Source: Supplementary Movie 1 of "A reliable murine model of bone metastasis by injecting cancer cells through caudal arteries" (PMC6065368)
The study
The authors look for an arterial route, reachable without surgery, for delivering cancer cells to mouse bone marrow. They test injection into the caudal artery, which runs along the tail, and compare it with other injection routes.

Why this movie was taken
Before using cancer cells, they followed where injected material travels. A mouse is given 50 µL of nanoparticles (OTN ceramic probe Y) through a cannula line connected to the caudal artery. No cancer cells are injected here. The image is greyscale near-infrared II fluorescence (excitation 980 nm, emission 1530 nm, camera exposure 500 ms); brighter means more nanoparticle signal. It is a single view with no labels, clock or scale bar, so playback speed, time of injection and scale are not known. Mouse strain and sex are not stated for this experiment. A companion movie shows the same probe injected into the tail vein.

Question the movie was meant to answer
After injection into the caudal artery, where in the body does the nanoparticle signal appear, and how fast?

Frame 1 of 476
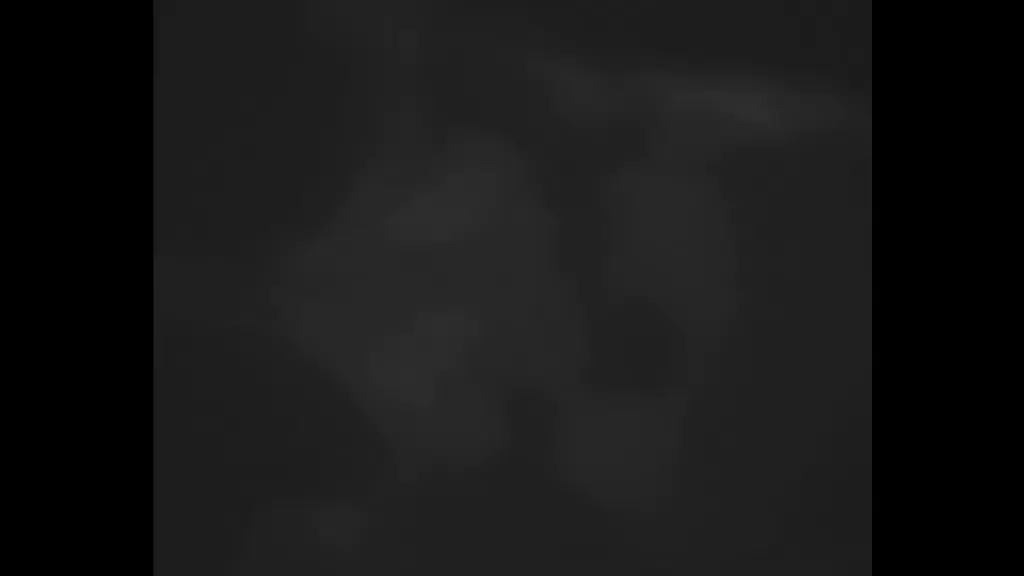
The system is a living mouse's arterial tree, with nanoparticles standing in for the cancer cells to be injected later. The caudal artery continues from the end of the abdominal aorta through the median sacral artery and normally carries blood toward the tail tip. A pushed injection must therefore travel against that flow, probably as far as the lower aorta. There, resuming arterial flow could sweep it into the iliac and femoral arteries, and from these into the hind-limb muscle, skin and, through nutrient arteries, bone marrow. Tail-vein blood, by contrast, returns to the right heart and meets the lung capillaries first. The experiment asks whether the arterial route delivers material to the hindquarters before it recirculates, and how quickly.

The animal appears to be at or near baseline: its body is barely distinguishable from the background as recorded, and even brightening shows only a broad, dull silhouette with slightly brighter patches, with no vessel or organ clearly filled with probe. Those patches are probably residual excitation light or weak tissue background, although a little probe already present cannot be excluded. Head, tail and limbs cannot be assigned confidently yet; probe arrival should help orient the anatomy. The signal tracks particles in blood and tissue, and cannot by itself show entry into marrow.

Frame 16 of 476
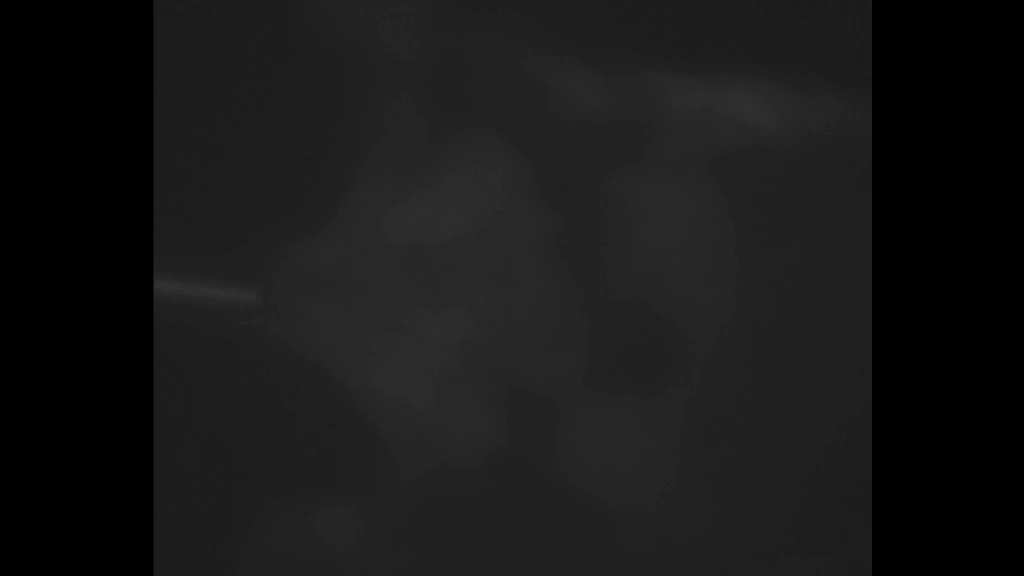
The injected nanoparticles have now entered the view, faintly filling a single narrow channel that runs up to the tapering end of the body. It is absent at frame 11 and present along its whole visible length by frame 16, so filling was abrupt, as expected of a pushed injection rather than diffusion. Its signal is only about half as strong again as the background, so this is probably the diluted leading edge of the bolus. The channel lies within a faint band already present at baseline, probably the tail, which would make the tapered end the rump and the channel the caudal artery carrying probe toward the trunk against its normal flow. Its straightness and sharp end also fit the cannula line, with probe not yet in blood.

The signal stops just short of the body. Either the bolus front has reached only this point, or thicker tissue at the tail base hides a vessel diving toward the pelvis. The trunk and its paler patches have not brightened, so no detectable probe has reached limb or organ vessels. That unchanged pattern supports reading those patches as pre-injection background.

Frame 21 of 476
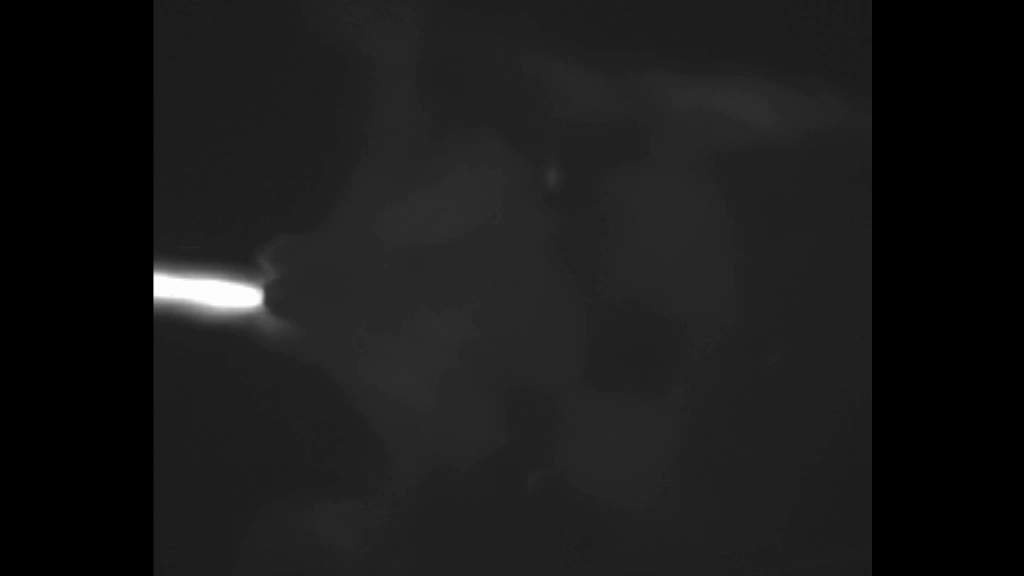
The injection is still delivering nanoparticles: the channel at the tail base has gone from a faint line to detector saturation along the same course. A more concentrated part of the bolus has probably replaced the diluted leading edge. Its end has hardly moved despite this surge, which argues against the earlier idea that it marks the bolus front. More likely, the caudal artery dives beneath tissue too thick for its signal to escape, although a cannula end or blocked flow remains possible. Saturation and scattered light make the vessel's apparent widening unreliable, so it does not show arterial dilation.

Tiny isolated spots have appeared at matching points beside the pelvis, clear on one side and weaker on the other, with a still fainter one farther headward. They are probably the first probe in arteries: they lie well away from the tail, with no halo of glow leading to them, unlike the wisps flanking the tail base, which may be tail light catching skin or fur. Probe would then have travelled from the tail through hidden deep vessels to both sides of the pelvis within a single camera image. The hindquarters otherwise remain at baseline, so no hind-limb branches are filled yet.

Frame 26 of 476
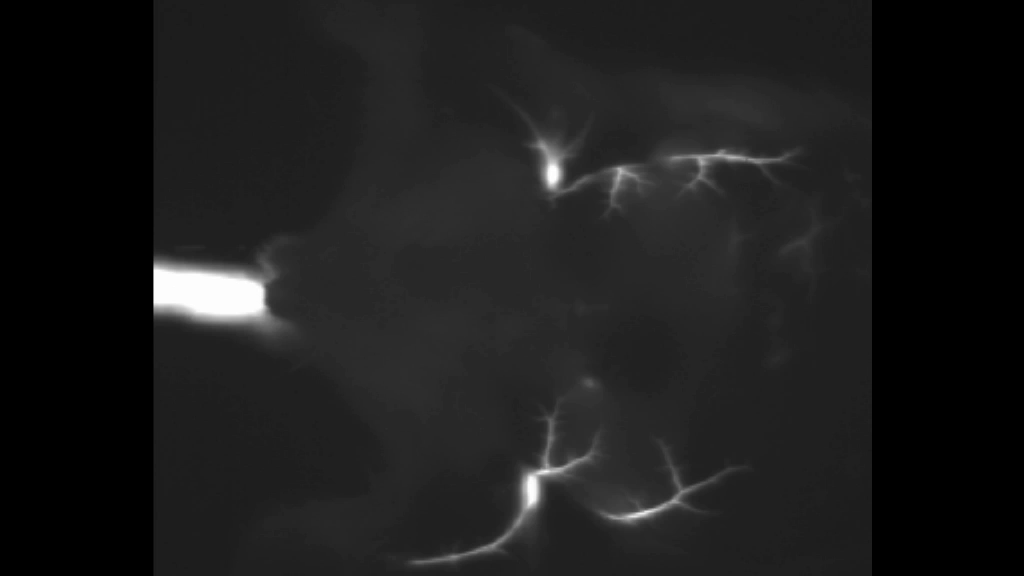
The nanoparticles now fill the animal's arterial circulation on both sides: two branching trees light up together from one camera image to the next, a step of at least 0.5 s at the stated exposure. Each is brightest at a short trunk beside the pelvis, where the first isolated spots appeared, and thins into finer branches. No lit path joins them to the tail, so probe probably travelled through deep vessels, reaching the lower aorta against normal flow and then being carried into both iliac arteries. This supports the caudal artery diving out of view and argues against blocked flow.

The short trunks are probably femoral arteries surfacing at the groin, with superficial epigastric branches running headward. A limb-directed branch is strong on one side and only a faint streak on the other. If this is a dorsal view, they would instead be arteries perforating toward the flank skin.

Weak branches are also appearing farther headward, so a little of the bolus was probably pushed above the point where the iliac arteries leave the aorta. Surrounding tissue shows no clear blush, so probe is visible mainly in larger superficial vessels; marrow delivery remains unresolved.

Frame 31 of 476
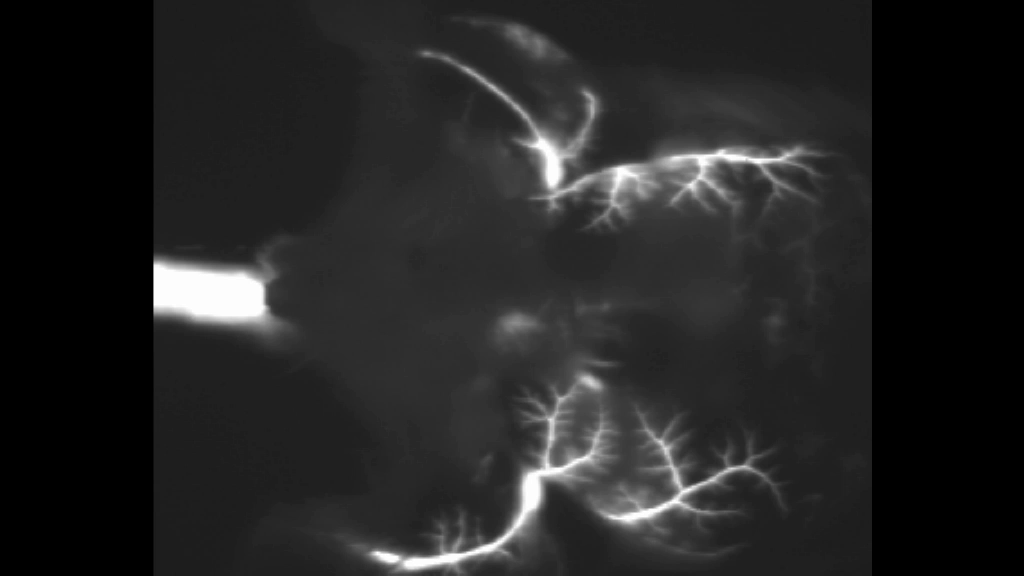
The hind-limb arterial beds are filling from trunk to twig on both sides. The groin trunks remain brightest, the branches seen at frame 26 have strengthened along the same courses, and successively finer side branches now carry probe. This orderly spread fits arterial inflow; no separate draining veins are evident. The limb-directed branch that was only a faint streak now extends far outward beside a diffuse patch, while its counterpart is nearly saturated and bears small twigs. This strengthens the reading of femoral arteries supplying limb and superficial epigastric branches, although the view is still unconfirmed.

Blurred patches near the midline are probably probe in deeper pelvic or abdominal-wall vessels. The faint headward branches have not strengthened comparably, and one has dimmed, so visible delivery currently favours the hindquarters. Haze between twigs could mean early microvascular filling or scattered light. Neither it nor the arterial filling shows probe inside marrow.

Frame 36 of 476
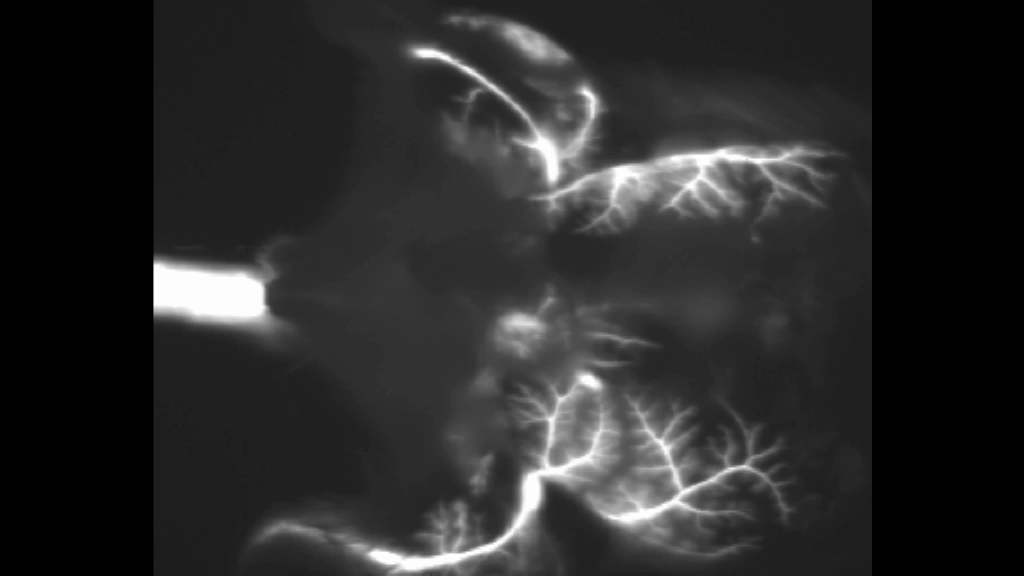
The nanoparticles are now reaching farther down the hind limbs and into smaller vessels. On one side, the limb artery's visible course has lengthened well past its earlier bright end, curving toward the foot, probably along the saphenous artery. Its counterpart has brightened at its far end and gained a small side branch. This outward advance fits continued arterial inflow.

Haze has strengthened between the twigs of both trees while their main branches keep the same courses. This favours probe entering arterioles and capillaries of skin or muscle, though scattered light and out-of-focus vessels still contribute. Leakage from vessels is less likely so soon, but cannot be excluded.

Near the midline, the blurred patch has brightened and fine branches have sharpened beside it, supporting perfusion of pelvic or abdominal-wall vessels. The faint headward branches have faded further, so visible delivery still favours the hindquarters. No draining veins can be identified, and bone marrow remains unresolved beneath these superficial vessels.

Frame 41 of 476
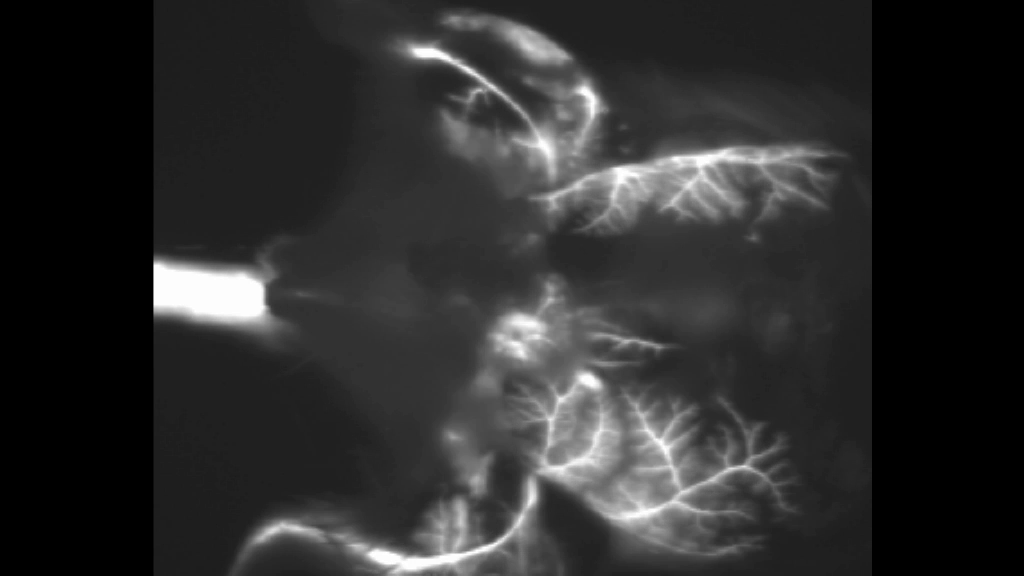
The densest part of the nanoparticle bolus is now leaving the large supply arteries and moving into smaller vessels downstream. The groin trunks, nearly saturated five frames ago, have dimmed and look narrower on both sides, while haze between the finer branches has grown. The narrower look probably reflects less glare rather than constriction. Incoming blood carrying less probe is the likeliest cause, as the injection slows or ends. The tail is still saturated, so probe remains there or in the line, but brightness does not show that it is flowing.

Falling trunk signal alongside rising haze strengthens microvascular filling over scattered light, since scatter from the trunks should have weakened with them. Farther out, one limb artery now lights up around its bend toward the foot, so the front is still advancing.

The patch near the midline has brightened and resolved into lobes around a darker centre, suggesting later perfusion of a pelvic or perineal bed. No draining veins are evident, and marrow remains unresolved.

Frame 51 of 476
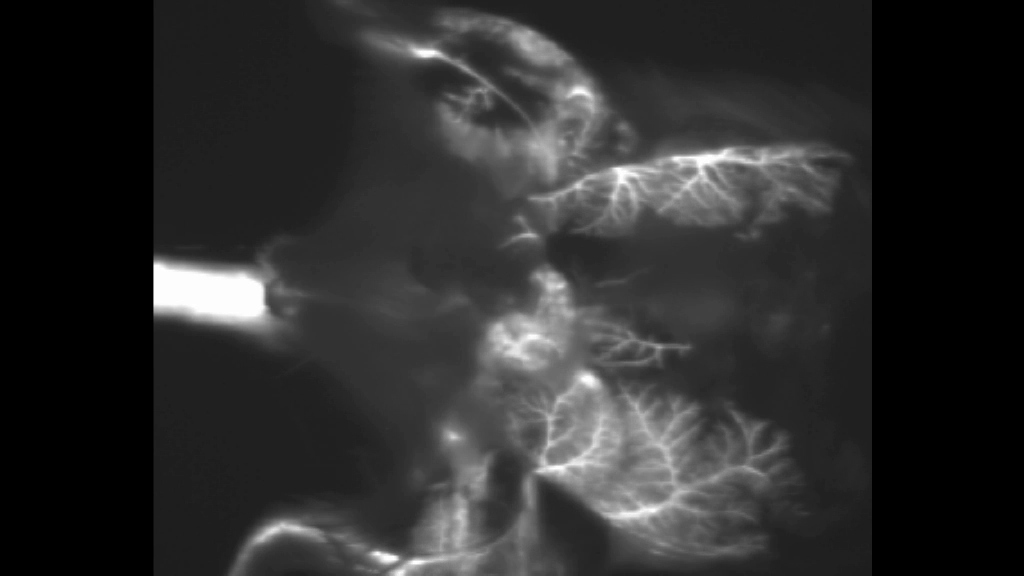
The hind-limb beds are now passing from arterial filling to a capillary-level blush. The limb arteries have faded most: one is reduced to a thin thread along the thigh, and its counterpart has dimmed steadily along its inner stretch. Their far ends remain bright, and on one side signal extends farther toward the foot. This supports a bolus tail carried downstream by probe-poor blood, rather than stalled flow.

The probable superficial epigastric trees clear more slowly. Their branches are still visible, but haze fills the gaps between them and finer twigs have emerged, as expected if small, high-resistance vessels pass particles on slowly. The blush stays within each tree's territory, favouring microvascular filling over widespread leakage.

The lobed midline bed has lost contrast while a neighbouring lobe filled, and a short branch appeared near the midline on the opposite side, so some deep or small vessels are reached late. The headward trunk remains nearly dark, so recirculation is not yet evident. Draining veins cannot be distinguished, and marrow entry remains untested.

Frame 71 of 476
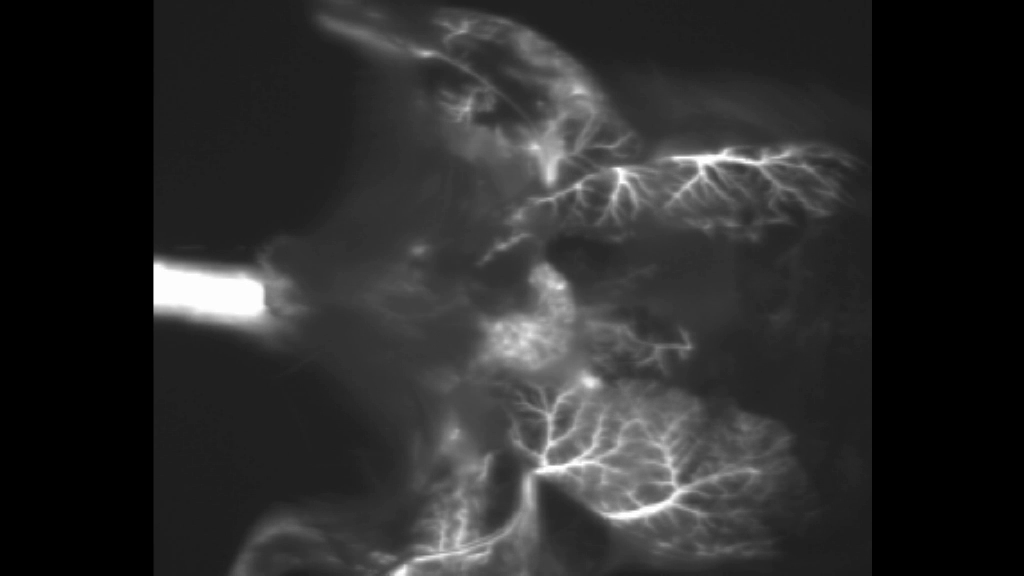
The hind-limb circulation is probably entering its venous phase, with nanoparticles leaving the capillary beds and collecting in draining vessels. In the larger epigastric territory, many arterial twigs dissolve into blush while another set of branches sharpens gradually, converging on the groin, and a trunk farther out becomes thicker and brighter. The opposite tree also regains a bright, broad trunk. Some finer twigs noted at frame 51 may therefore have been early veins.

The limbs support this reading: signal around the bend toward the foot has faded, while vessels nearer the groin brighten and now run partly as a parallel pair, as expected of an artery and its vein. The opposite thigh artery keeps fading, and the headward trunk stays nearly dark, arguing against a second injection pulse or recirculation, although flow direction is not directly visible.

The midline bed has become an even, speckled blush, consistent with capillary filling, while a short vessel nearby lengthens toward the tail. Marrow entry remains unresolved.

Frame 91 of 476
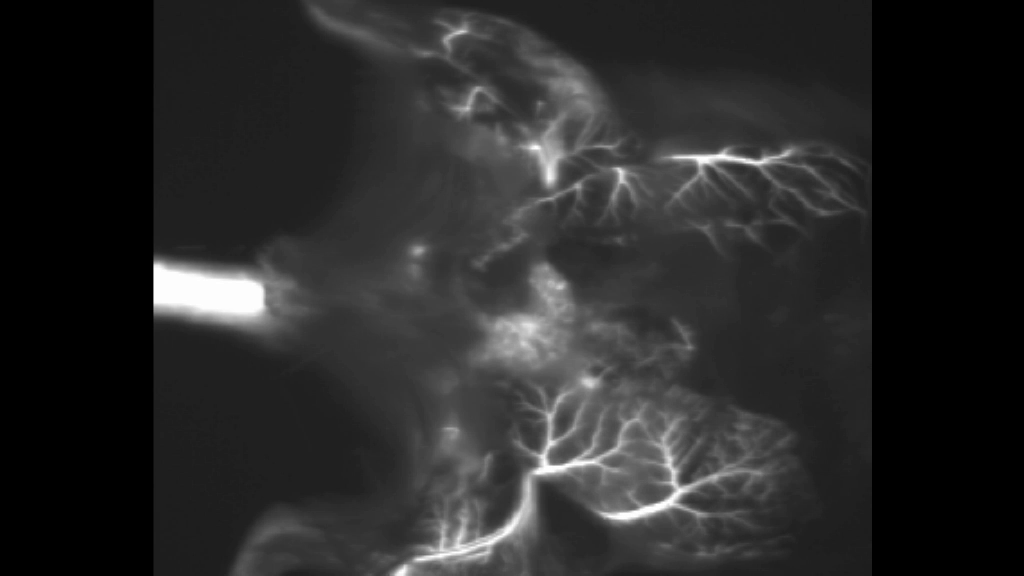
The hind-limb circulation is now draining: nanoparticles are leaving the capillary beds and collecting in veins. In both epigastric territories the blush thins as smoother branches stand out, converging on trunks that remain bright. On the smaller side, tributaries extend farther headward and toward the midline, probably because the most distant capillaries empty last. A fresh arterial pulse should have relit the feeding arteries, yet the thin thigh artery has all but disappeared while hooked vessels farther down that limb sharpen. This strengthens the venous reading from frame 71, although direction of flow is still inferred.

In the opposite limb, haze around a row of parallel side branches clears and the vessel they join brightens toward the groin, as expected of muscle or skin veins emptying into the femoral vein.

The midline bed keeps its speckled blush and dims only slightly, so it clears more slowly. The headward trunk shows no obvious recirculation, and any retention in marrow remains unresolved.

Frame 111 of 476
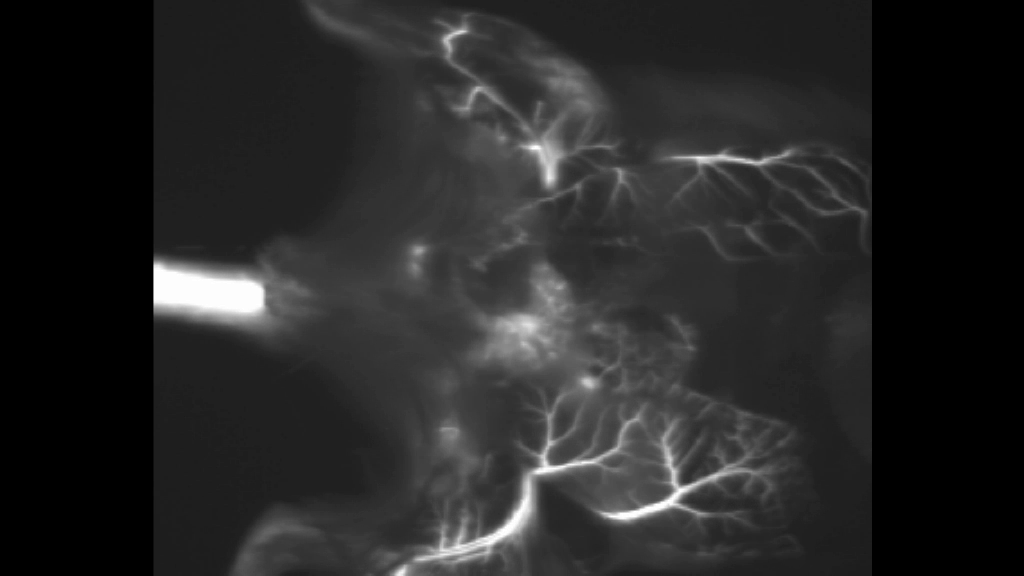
Venous return from the hind limb is now visible as a connected route. In the smaller-tree limb, the hooked vessels that sharpened by frame 91 join a straight vessel along the thigh, which becomes continuous with the bright groin trunk. It builds up gradually after the thigh artery had faded, while the groin supply shows no matching new surge. This is the best support so far for a saphenous or femoral vein carrying nanoparticles from distal limb beds toward the trunk, although a late arterial refill is not strictly excluded.

A second route is opening in the smaller epigastric territory. Tributaries close to the groin thin, while distant ones reach a straight line beside the midline, turn there and send probe headward in short advancing fronts. That movement is away from the groin, so part of this skin probably drains toward the thorax. A fine branched vessel also emerges beside the midline bed, probably draining its neighbouring blush; the speckled bed itself clears slowly.

A faint, broad glow at the headward edge of the trunk has grown steadily. It is probably recirculated probe reaching a deep organ: in the companion tail-vein movie the same edge brightens as a smooth crescent, as liver would.

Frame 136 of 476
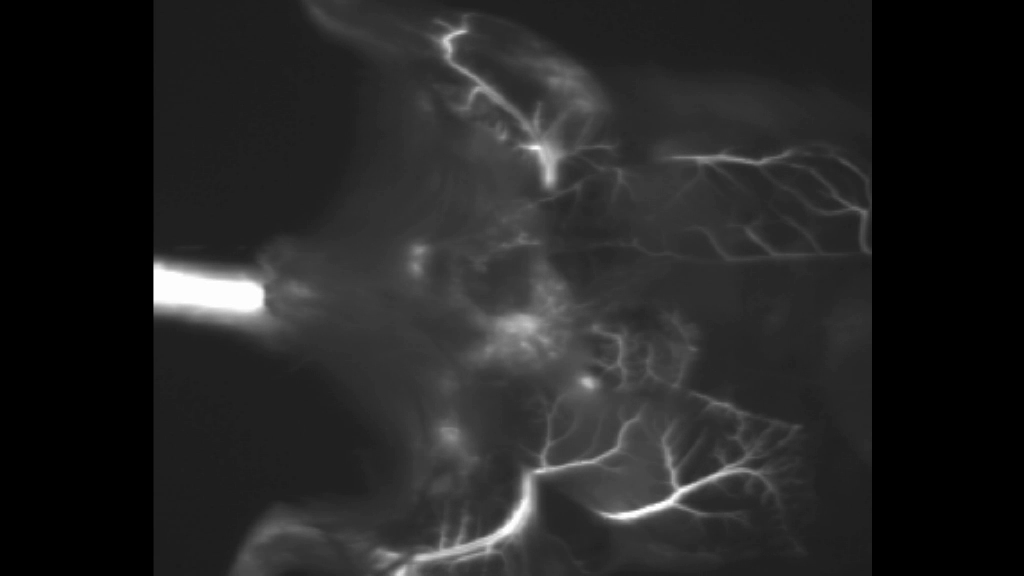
The hind-limb tissue is still emptying its nanoparticles into veins, and a second outlet is now in use. In the smaller epigastric territory, branches near the groin fade and the main trunk thins, while a vessel at the headward end thickens. A fine vessel running lengthwise just beside the midline becomes nearly continuous. It fills in pieces: from the points where tributaries join it, probe advances headward until neighbouring pieces meet. This shows blood moving away from the groin, so the earlier picture of drainage converging only on the groin was too simple. The vessel probably collects late blood from the abdominal skin and carries it toward thoracic veins.

In the larger territory, proximal twigs dim while a vein-like channel sharpens along its midline-facing edge. Beside it, blush clears into several small branched vessels, consistent with late capillary emptying.

The smaller-tree limb's thigh vessel broadens toward the groin as one hooked tributary fades, strengthening its venous identity. The speckled midline bed dims slowly. The headward glow has levelled off, as an organ receiving a dilute second pass would, though the organ is not resolved. Marrow retention remains unresolved.

